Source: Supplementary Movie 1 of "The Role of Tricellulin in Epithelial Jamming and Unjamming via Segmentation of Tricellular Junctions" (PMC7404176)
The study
The authors develop image-analysis software that scores how mature the junctions are where three epithelial cells meet, using the protein tricellulin. They apply it to cultured sheets of MDCK (dog kidney epithelial) cells during growth, wound healing and osmotic changes.

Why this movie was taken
It is part of the basic description of how two MDCK strains behave in culture; a companion movie shows the other strain, which carries a yellow fluorescent membrane protein. This one shows untreated wild-type MDCK cells, seeded below confluence on fibronectin-coated glass. It is a single panel of transmitted-light (bright-field) microscopy with no fluorescent marker, taken with a 20× objective at 37 °C and 5% CO2. It covers 120 h of culture. The methods give one image every 20 min, but the file has 191 frames, many of them repeats, so the time between frames here is unsure. No clock or scale bar is visible in the first and last frames.

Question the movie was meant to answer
How do cell movement, cell density and cell shape behave over days in a wild-type MDCK culture?

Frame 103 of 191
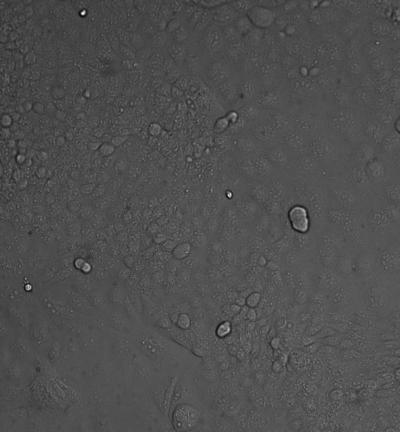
MDCK cells are kidney tubule epithelial cells that grip fibronectin through integrins and each other through cadherin-based and tight junctions, with tricellulin sealing the points where three cells meet. At low density they spread, crawl and divide. As division packs the sheet, contact inhibition and crowding normally slow both movement and proliferation, and cells become small and compact: the jamming transition. This untreated wild-type culture asks how motion, density and shape change together over days, with contrast coming only from refraction at cell edges, nuclei and granules. Before this, it has gone from a few isolated cells (day 1) to small compact islands (day 2) and then to broad sheets still separated by bare glass (day 3).

Here, at the start of day 4, the cells form a nearly continuous layer, so the culture has closed its large gaps out of sight or is shown in a fuller field. Crowding is uneven. Nuclei and granular cytoplasm sit close together in the upper left and lower right, whereas cells toward the right and lower left are broad and so thin that their borders nearly vanish. A few in the lower left are stretched or drawn to points, suggesting traction on the substrate. Bright, rounded cells stand above the sheet; the paired ones may be dividing, while the smallest refractile bodies are more likely dying or shed cells. One frame cannot separate these, nor show whether the dense regions have slowed.

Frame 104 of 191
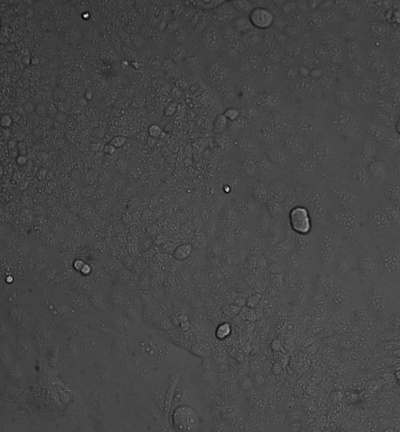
The sheet is still turning over cells by division while its overall arrangement barely moves. Near the top edge, a large cell has drawn into a sharply outlined sphere, probably by tightening its actomyosin cortex on entering mitosis. Left of the lower crowded patch, a smooth rounded cell has become a cluster of smaller lobes. This could be cytokinesis, though apoptotic blebbing could look similar. At upper right, a bright pair has faded toward the level of the sheet, as daughters would when they flatten and re-adhere after division.

The broad, thin cells at lower left keep almost the same positions and outlines, so migration there is slow over this interval. The small refractile body beside them shifts much farther than its neighbours, which fits a loose dead cell or fragment.

The two brightest pairs show no clear progress, weakening my suggestion that they are dividing; they may be rounded cells resting on the layer.

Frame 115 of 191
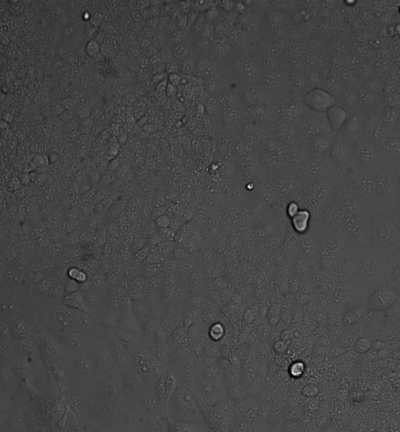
The sheet is both adding and removing cells, with clear examples of each. In the dense lower-right patch, a cell swells into a smooth, rounded form, breaks into a mass of blebs, then condenses into a compact refractile body on the layer. That order fits apoptosis: caspases typically loosen the cortex so that myosin-driven contraction pushes out blebs. No lasting gap appears; in other MDCK sheets, neighbours crawl beneath a dying cell and tighten actomyosin cables around it (PMC7810754), so they probably closed the site here too.

In the sparse upper right, broad neighbours enter mitosis one after another. The first rounds up with a bar across its middle, probably the metaphase plate, and splits; the cell beside it then forms its own plate and splits two steps later. By now a third is rounding up next to one of the second cell's daughters, while the first pair flattens. The sphere at the top edge also became two cells, supporting mitosis.

The crowded upper-left cells shift less than half as far over the same steps as the broad cells at right and lower left, so density already restrains movement locally. The lobed cell I left open became a pair and smoothed into the layer, favouring cytokinesis. The bright pair at right elongated and separated into unequal pieces, perhaps loose cells rearranging or a late, uneven division.

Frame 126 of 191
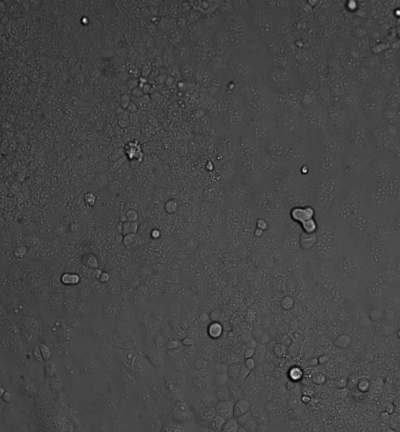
Division is filling the sparse zones while the crowded upper-left zone sheds cells. At lower left, two broad, thin neighbours round up and divide in turn, the second just after the first has split. The two bodies now pressed together there are probably one daughter from each rather than sisters. In the sparse upper right, the third cell stays a sphere for several steps, then gives way to two smaller cells that flatten back into the layer.

In the crowded zone, neighbours draw toward a point in a rosette, a bright body rises at its centre, and it is now a cluster of blebs. That order fits extrusion of a dying cell, in which, in other MDCK sheets, neighbours crawl beneath it and draw in with actomyosin cables (PMC7810754). Crowding may trigger it, but a dying cell could also start the pull. Another cell, beneath the compact body at lower right, rounds up and breaks into small blebs.

The lone bright cells in the lower half barely change, too long for ordinary mitosis. The clump at right now has three lobes and stays on top, favouring loosely attached cells over my late-division idea.

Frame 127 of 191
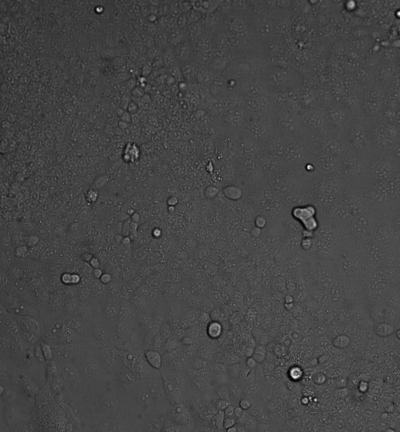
Several cells complete mitosis in this one step while others round up to begin it, so proliferation continues in a sheet whose broader arrangement hardly moves. The clearest case lies beneath the three-lobed clump. A rounded cell with a bar across its middle, probably the metaphase plate, is now two bodies separated at right angles to that bar, as expected when the spindle pulls chromatids apart and an actomyosin ring cleaves between them. Spheres at mid-left and lower centre also become pairs. The mid-left pair looks unequal, perhaps because the division axis is tilted.

Two pale cells round up near the centre, and another does so among the thin cells at lower left; these are probably entering mitosis. The earlier lower-left daughters still sit pressed together, only slightly flatter, so they are slow to re-spread.

Loss continues too: the crowded-zone bleb cluster persists. Beneath the compact body at lower right, the separate cell that had blebbed is now a few small fragments, consistent with late apoptotic breakup. With gains and losses both visible, this step alone cannot give net density change.

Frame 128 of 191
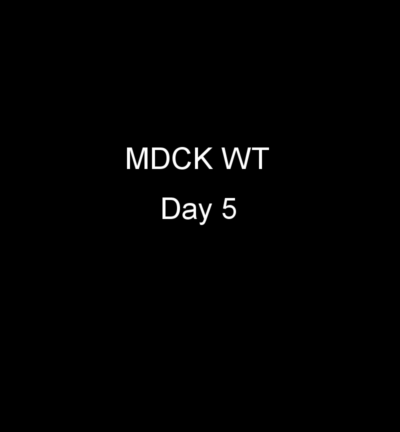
No cells are visible here: a title card, "MDCK WT Day 5", replaces the culture, so the mitotic pairs and bleb cluster of the last frame cannot be followed to their outcome. The movie is divided by culture day, and the divisions and cell losses described so far belong to day 4. If its 25 images were taken 20 min apart, they cover only about 8 h of that day, and most of the time before day 5 passes unseen.

That sheet was still proliferating and unevenly packed, so contact inhibition had not stopped the cell cycle throughout the layer. Movement did weaken, however: between images four steps apart, cells shifted about half as far late on day 4 as at its start. If division keeps outpacing loss, the day 5 cells should be smaller and more compact, the thin zones filled in, and neighbour exchange and mitosis rarer, as expected on approach to jamming. Continued division and broad cells would argue against that. Any jump in density or position across this card should not be read as rapid movement, since the elapsed time and continuity of the field are unknown.

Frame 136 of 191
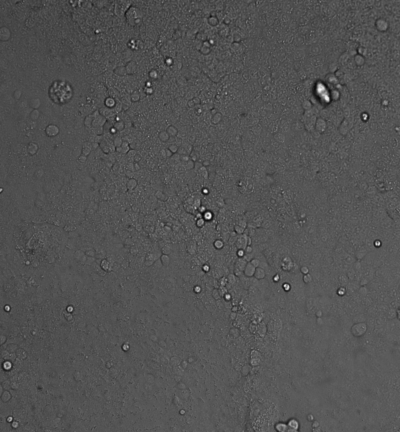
By day 5 the MDCK cells seem to form a continuous, level layer. No open substrate is evident, and most borders have almost vanished into a fine granular texture. Tightly joined cells of similar height would refract little light at their edges, though a shifted focal plane could also hide borders, so the smaller, compact cells I predicted are neither confirmed nor excluded.

Cell loss is the more visible sign of turnover. Small refractile bodies lie across the sheet, many along a diagonal band through the centre, and a large lobulated sphere at upper left resembles a blebbing, dying cell. Crowding-driven extrusion could supply these bodies, but loose debris can also collect there. Smooth, pale rounded cells, some in clusters, may be mitotic, swollen or doming above the layer; none shows a clear metaphase plate. With only one day 5 image so far, slowing or jamming cannot be judged.

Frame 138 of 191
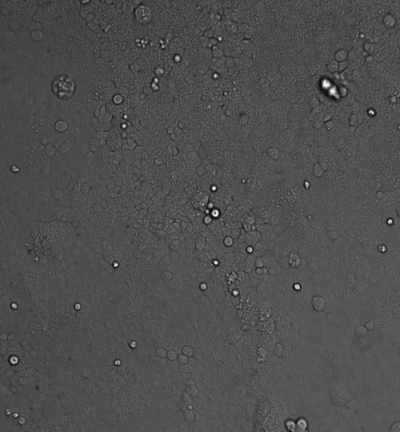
The MDCK sheet is still dividing and losing cells on day 5, so crowding has not stopped turnover. Toward the lower right, one large, smooth sphere becomes two smaller bodies side by side, as expected of mitosis and cytokinesis. Other pale cells round up among flat neighbours, including a chain of four at lower centre, while the rounded pair beside the central band loses its clear outlines. This rapid appearance and loss makes mitosis more likely for many of the pale cells, although brief doming remains possible without visible metaphase plates.

Left of that band, a granular, lobulated cell condenses into a compact refractile body, the order expected of late apoptosis; no gap remains.

Most attached bodies move together by a similar amount, so stage drift is likelier than collective migration. A few refractile bodies travel much farther, fitting loose debris. Slow rearrangement is plausible, but the nearly invisible borders prevent a test of jamming.

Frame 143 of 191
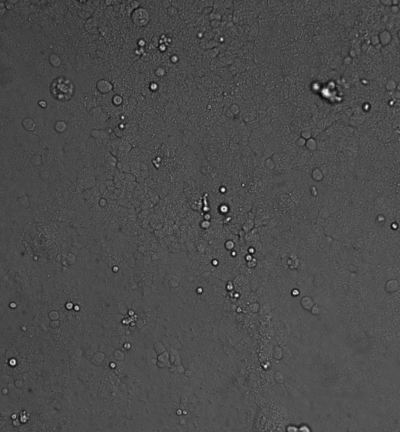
The day 5 sheet keeps dividing, often in clusters, and one division appears abnormal. At lower centre, the chain of four pale cells breaks into rows of smaller bodies within two steps, the middle cells first, and three cells beside it then round up in turn. This confirms mitosis rather than doming there, with neighbours dividing almost together. Toward the lower right, another sphere splits in two, and the daughters flatten into the layer.

Below the bright clump at upper right, a pale cell nearly twice as wide as the other round cells rounds up, holds that shape while other mitoses finish, then gives way to three bodies meeting at a point. This suggests a tripolar division, probably by a cell with extra centrosomes and perhaps doubled DNA, since multipolar spindles often delay anaphase. No other round cell touched it one step earlier, which weakens the alternative of a normal pair beside a third cell, but no spindle or chromosomes are visible.

Loss continues at lower left, where, beside a pale, rounded cell, neighbours draw toward a point in a radial pattern, whose centre then becomes a cluster of refractile blebs. This fits apoptosis with neighbours moving inward to extrude it. The bright clump also breaks into more lobes, favouring dying cells.

The lobulated sphere at upper left barely changes, weakening my suggestion of active blebbing. The attached landmarks keep their arrangement, so local turnover continues with little visible migration.

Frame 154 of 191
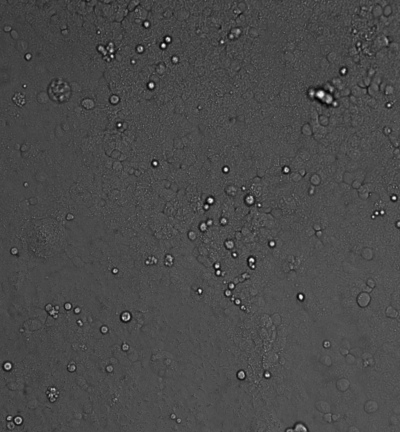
Division and death both run high in the day 5 sheet, but in different places. Toward the lower right, about ten cells round up and split into pairs that fade into the layer, often neighbours in quick succession, and hardly any die. In the central band and at lower left, death dominates. In the band, a lobulated cell blebs and then condenses into a compact refractile body, and cells at lower left and lower centre follow the same course, as expected when caspases and cortical contraction dismantle apoptotic cells. The compact bodies stay in place, so corpses accumulate on the layer while divisions leave little lasting trace; no holes open beneath them. New bleb clusters appear near the left and lower-left edges. One possibility is that crowded zones shed cells while roomier ones divide, though borders are too faint to compare densities.

The three bodies I read as a possible tripolar division flatten together soon after they appear. This fits sister cells but does not prove three poles. Right of the band, a sphere gives way to a small pair that merges into the layer, as in normal mitosis. Its round neighbour persists throughout, so it is more likely arrested or doming. At upper right, rounded cells and visible borders become more numerous, perhaps through crowding. Attached landmarks barely rearrange, consistent with slow migration but not proof of jamming.

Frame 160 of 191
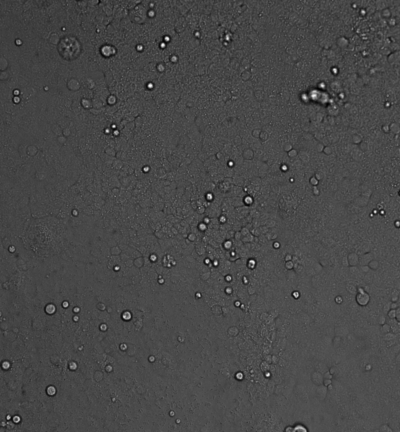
Cells keep dying across the day 5 sheet, and several deaths finish together. At the left and lower-left edges, bleb clusters draw into smooth, compact bodies, one within a single step, and the upper-left cluster ends as one large lobed body. Probably their blebs retract or fuse as the dying cells condense; no lasting gap opens beneath them.

Right of the central band, a pale sphere stays round, turns irregular, then shrinks to a small refractile body. This fits death after rounding, possibly during a stalled mitosis, although no chromosomes are visible.

Mitosis continues nearby: beneath the bright clump, two rounded cells give way to smaller bodies in the same step, one clearly a pair, and another pair forms closer to the centre a step later.

The lobulated sphere at upper left abruptly shifts while its attached neighbours stay put, so it is probably a loose dead cell or aggregate rather than part of the epithelium. The clump's turning and rearrangement also fits loose attachment. Attached cells still show little migration.

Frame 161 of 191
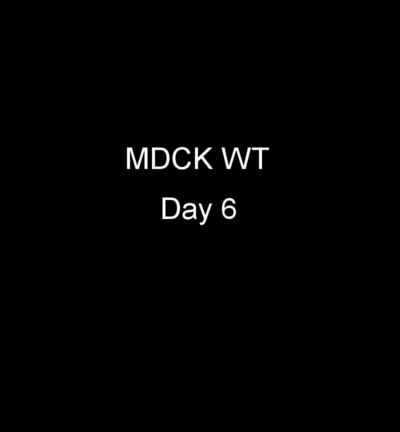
The card "MDCK WT Day 6" shows no cells, so the day 5 sheet goes out of view with turnover unfinished. Left of the central band, one cell was still a loose cluster of blebs, probably mid-apoptosis, and small rounded groups remained in the layer; neither can be followed to an outcome.

Day 5 only partly met my prediction of an approach to jamming. Attached cells rearranged little, but mitosis continued and compact corpses accumulated. Contact inhibition may therefore have restrained movement more than the cell cycle, with death offsetting some of the division; faint borders left density and cell shape unmeasured.

On day 6, a sheet near steady density should show fewer mitoses, balanced by extrusion, and a fixed arrangement of neighbours. Gaps or falling cover would instead suggest that death is outpacing division, perhaps from ageing medium. Fewer corpses could simply mean washing or a different field, not better survival.

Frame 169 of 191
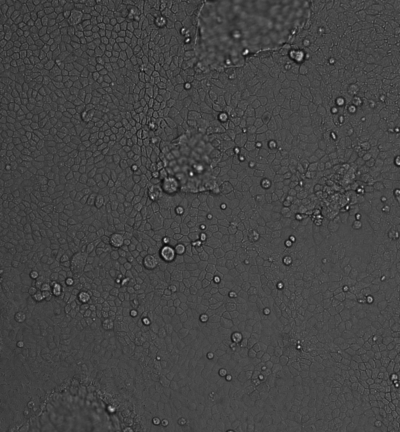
By day 6 the MDCK cells have formed a closed, cobblestone epithelium that seems to be pumping fluid beneath itself. Three patches, at the top edge, near the centre and at lower left, have sharp rims but cells blurred above the focal plane, as expected of domes. In other MDCK cultures, the basolateral Na⁺/K⁺-ATPase drives ion transport toward the substrate, water follows, and tight junctions hold the fluid in until the sheet lifts. If so, the bicellular and tricellular seals are working here, although piled-up cells could look similar. The rough, granular patch at right may be a collapsed dome or a heap of dying cells.

Small, tightly packed polygons at upper left and lower right, with broader cells near the centre, support the compaction I predicted, but density is still uneven. Scattered refractile bodies, probably shed cells, lie on the sheet without open gaps, so death has not outpaced cover. One day 6 image cannot test movement or jamming.

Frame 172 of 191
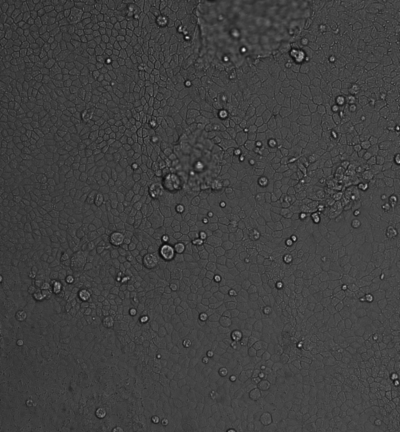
The epithelium drains one dome abruptly while another collapsed patch flattens back into the layer. The lower-left dome is gone in one step, and a flat, continuous layer lies where blurred, raised cells had been, which supports a fluid-filled blister over piled-up cells. Such speed suggests that a junction or a dying cell briefly let the trapped fluid escape, since slower pumping alone should deflate it gradually; neither leak nor rupture is visible.

The rough patch at right resolves into creased cells with recognisable borders and its margins merge with flat neighbours. This favours a collapsed dome settling back over my alternative of a heap of dying cells, although refractile bodies remain there.

The top dome persists, so its fluid is still retained. The central one blurs and loses contrast, but that could be rising or partial draining. Elsewhere neighbours barely move, while two adjacent pale cells round up at lower centre, possibly entering mitosis.

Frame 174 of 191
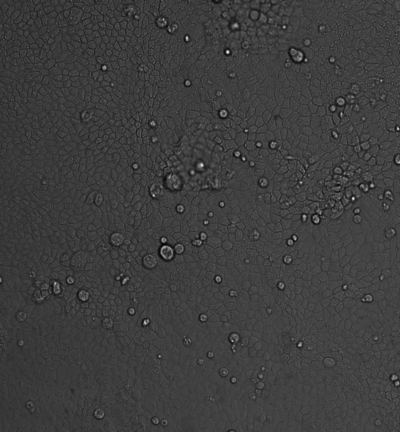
The epithelium drains its largest dome, the one at the top edge, again within a single step. The dome holds its full outline at first. Then its sharp rim is gone and its blurred cells drop close to the focal plane as small, bordered polygons, still slightly uneven. The cells stay joined with no open gap, so fluid probably escaped through a brief leak at a junction or dying cell, although no breach is visible. With the lower-left collapse, this suggests that domes fill until a local seal fails, while the rest of the sheet stays closed.

The central dome keeps its footprint and blurred cells, so it still holds fluid. The right patch stays creased, so the cells there flatten more slowly than fluid is lost.

The two pale cells at lower centre give way in one step to a row of smaller bodies on the same site, at least three of them distinct. This supports mitosis, so the compact day 6 sheet still divides. Another pale cell rounds up toward the lower right. Neighbours outside the domes scarcely rearrange.

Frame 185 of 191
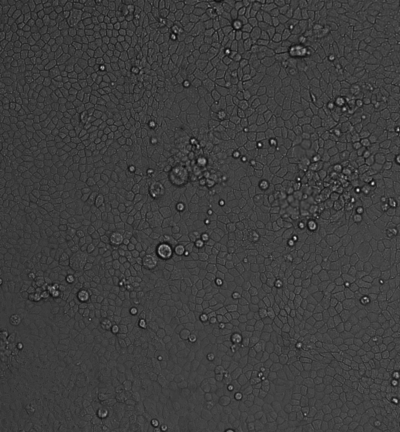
The epithelium drains two more domes, each within one step. The central dome first rises slowly: its cells blur further over nearly the same footprint for about ten steps. That points to filling, not the partial draining I had left open. Just before it empties, bright bodies with dark rims appear near its upper margin, probably cells rounding up or being shed. Then it drops abruptly, the body riding on it comes into focus, and rounded, crumpled cells and debris are left with no clear gap. Pressure probably opened a brief leak, and a cell leaving the sheet could have provided it, though no breach is visible.

At the right patch's lower-left margin, creased cells lift over about three steps into a small dome, which flattens in a single step a little before the central one. Its cells then round up and rise again, perhaps refilling. A leak can therefore apparently reseal and pumping resume. The drained top dome has meanwhile settled into flat, bordered polygons.

Neighbours elsewhere hold their arrangement. One spindle-shaped cell or fragment leaves the right patch and crosses several cell widths of still epithelium, so it is either unusually motile or loose on top.

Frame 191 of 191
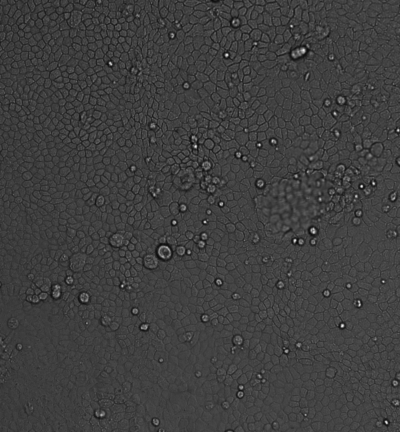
The epithelium refills a dome over the lower-left part of the right patch, confirming the refilling I suspected. The rounded, crumpled cells there blur a little more at each step and the lifted area widens, until a broad, sharply bounded group rides above the focal plane. Filling takes several steps, whereas each collapse took one. That fits fluid accumulating at a rate set by ion pumping and escaping through a sudden leak, and it implies that the junctions have resealed. A smaller blurred area just above may be lifting too.

The drained central dome does not refill. Its cells settle into bordered polygons, and the large round body on it loses contrast.

Outside the domes, neighbours keep their places. The spindle-shaped body turns and drifts over still cells, favouring a loose cell or fragment. The movie therefore ends with a closed, unevenly packed sheet whose cells barely exchange neighbours, consistent with jamming, though local tissue shape still changes as fluid collects and escapes.

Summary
MDCK cells attach to the substrate and to one another, and division packs them into an epithelium that replaces dying cells, seals and transports fluid. A few isolated cells (day 1, frames 9–28) give way to small compact islands (day 2, frames 37–61), then to broad sheets separated by bare glass (day 3, frames 70–94). My notes begin on day 4 (frames 103–127), when the sheet is nearly continuous but uneven, with broad, thin cells beside crowded patches. Cells rounded up and divided, often neighbours in turn, while others blebbed, condensed and were probably extruded without leaving lasting gaps. On day 5 (frames 136–160), divisions clustered at lower centre and lower right, corpses accumulated in the central band and at lower left, and movement slowed further. On day 6 (frames 169–191), bordered polygons formed a closed cobblestone layer. Raised, blurred patches behaved like fluid-filled domes: those at lower left, the top edge, the right patch and the centre each emptied in one step, by frames 170, 174, 182 and 185, and the one at right refilled by frame 191. Na⁺/K⁺-ATPase-driven transport and tight junctions, known from other MDCK work, probably explain the filling; brief leaks probably explain the collapses.

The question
The movie answers in relative terms. Cell movement falls in stages: the mean local shift between images four steps apart, after removing whole-field drift, halves during day 4, roughly halves again during day 5, and by the end of day 6 is about an eighth of its early day 4 value. Crowded upper-left cells on day 4 already move less than half as far as the broad cells. Density rises as movement falls: a cell in a thin zone at frame 103 covers roughly five to eight times the area of one in the compact polygons at frame 190. Relative to cell width the slowing is therefore smaller, perhaps two- to threefold; in other MDCK sheets cell velocity also scales with cell radius (PMC5990758). Shape changes from broad and thin to compact and polygonal. The slowdown and nearly fixed neighbours on day 6 are consistent with jamming, but division continues on days 5 and 6. Faint day 5 borders prevent shape measurement. The live images are distinct and only the title cards repeat; if images are 20 min apart, each day shows at most about 8 h, with long unseen gaps, and field continuity is uncertain. Absolute speeds and a jamming density cannot be obtained.

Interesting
1. Domes fill over several steps but empty in one (frames 169–191). The small right dome rose over about three steps, emptied at frame 182 and was rising again within about two, so a failed seal can recover. Bright bodies appeared on the central dome just before it fell. I am fairly confident of doming, but less so of whether a junction or a shed cell leaks. Confocal imaging of tricellulin and ZO-1 with a fluid tracer and a caspase reporter could locate leaks; ouabain should slow filling.

2. A cell nearly twice as wide as other round cells stayed rounded, then gave way to three bodies that later flattened together (frames 140–148). This could be a tripolar division of a polyploid cell. My confidence is moderate: no other round cell touched it beforehand, but no spindle or chromosomes are visible. Live histone, tubulin and centrosome markers would decide.

3. Division and death both continued on day 5 while movement fell, but in different places: about ten cells divided at lower right (frames 143–154) while deaths collected in the central band and at lower left. Movement may be restrained before proliferation, with local crowding steering cells toward death or division. I am confident that turnover continued, but unsure of its balance or whether crowding drives death. FUCCI and caspase reporters with tracked density, plus Piezo1 inhibition and fresh-medium controls, could test this.

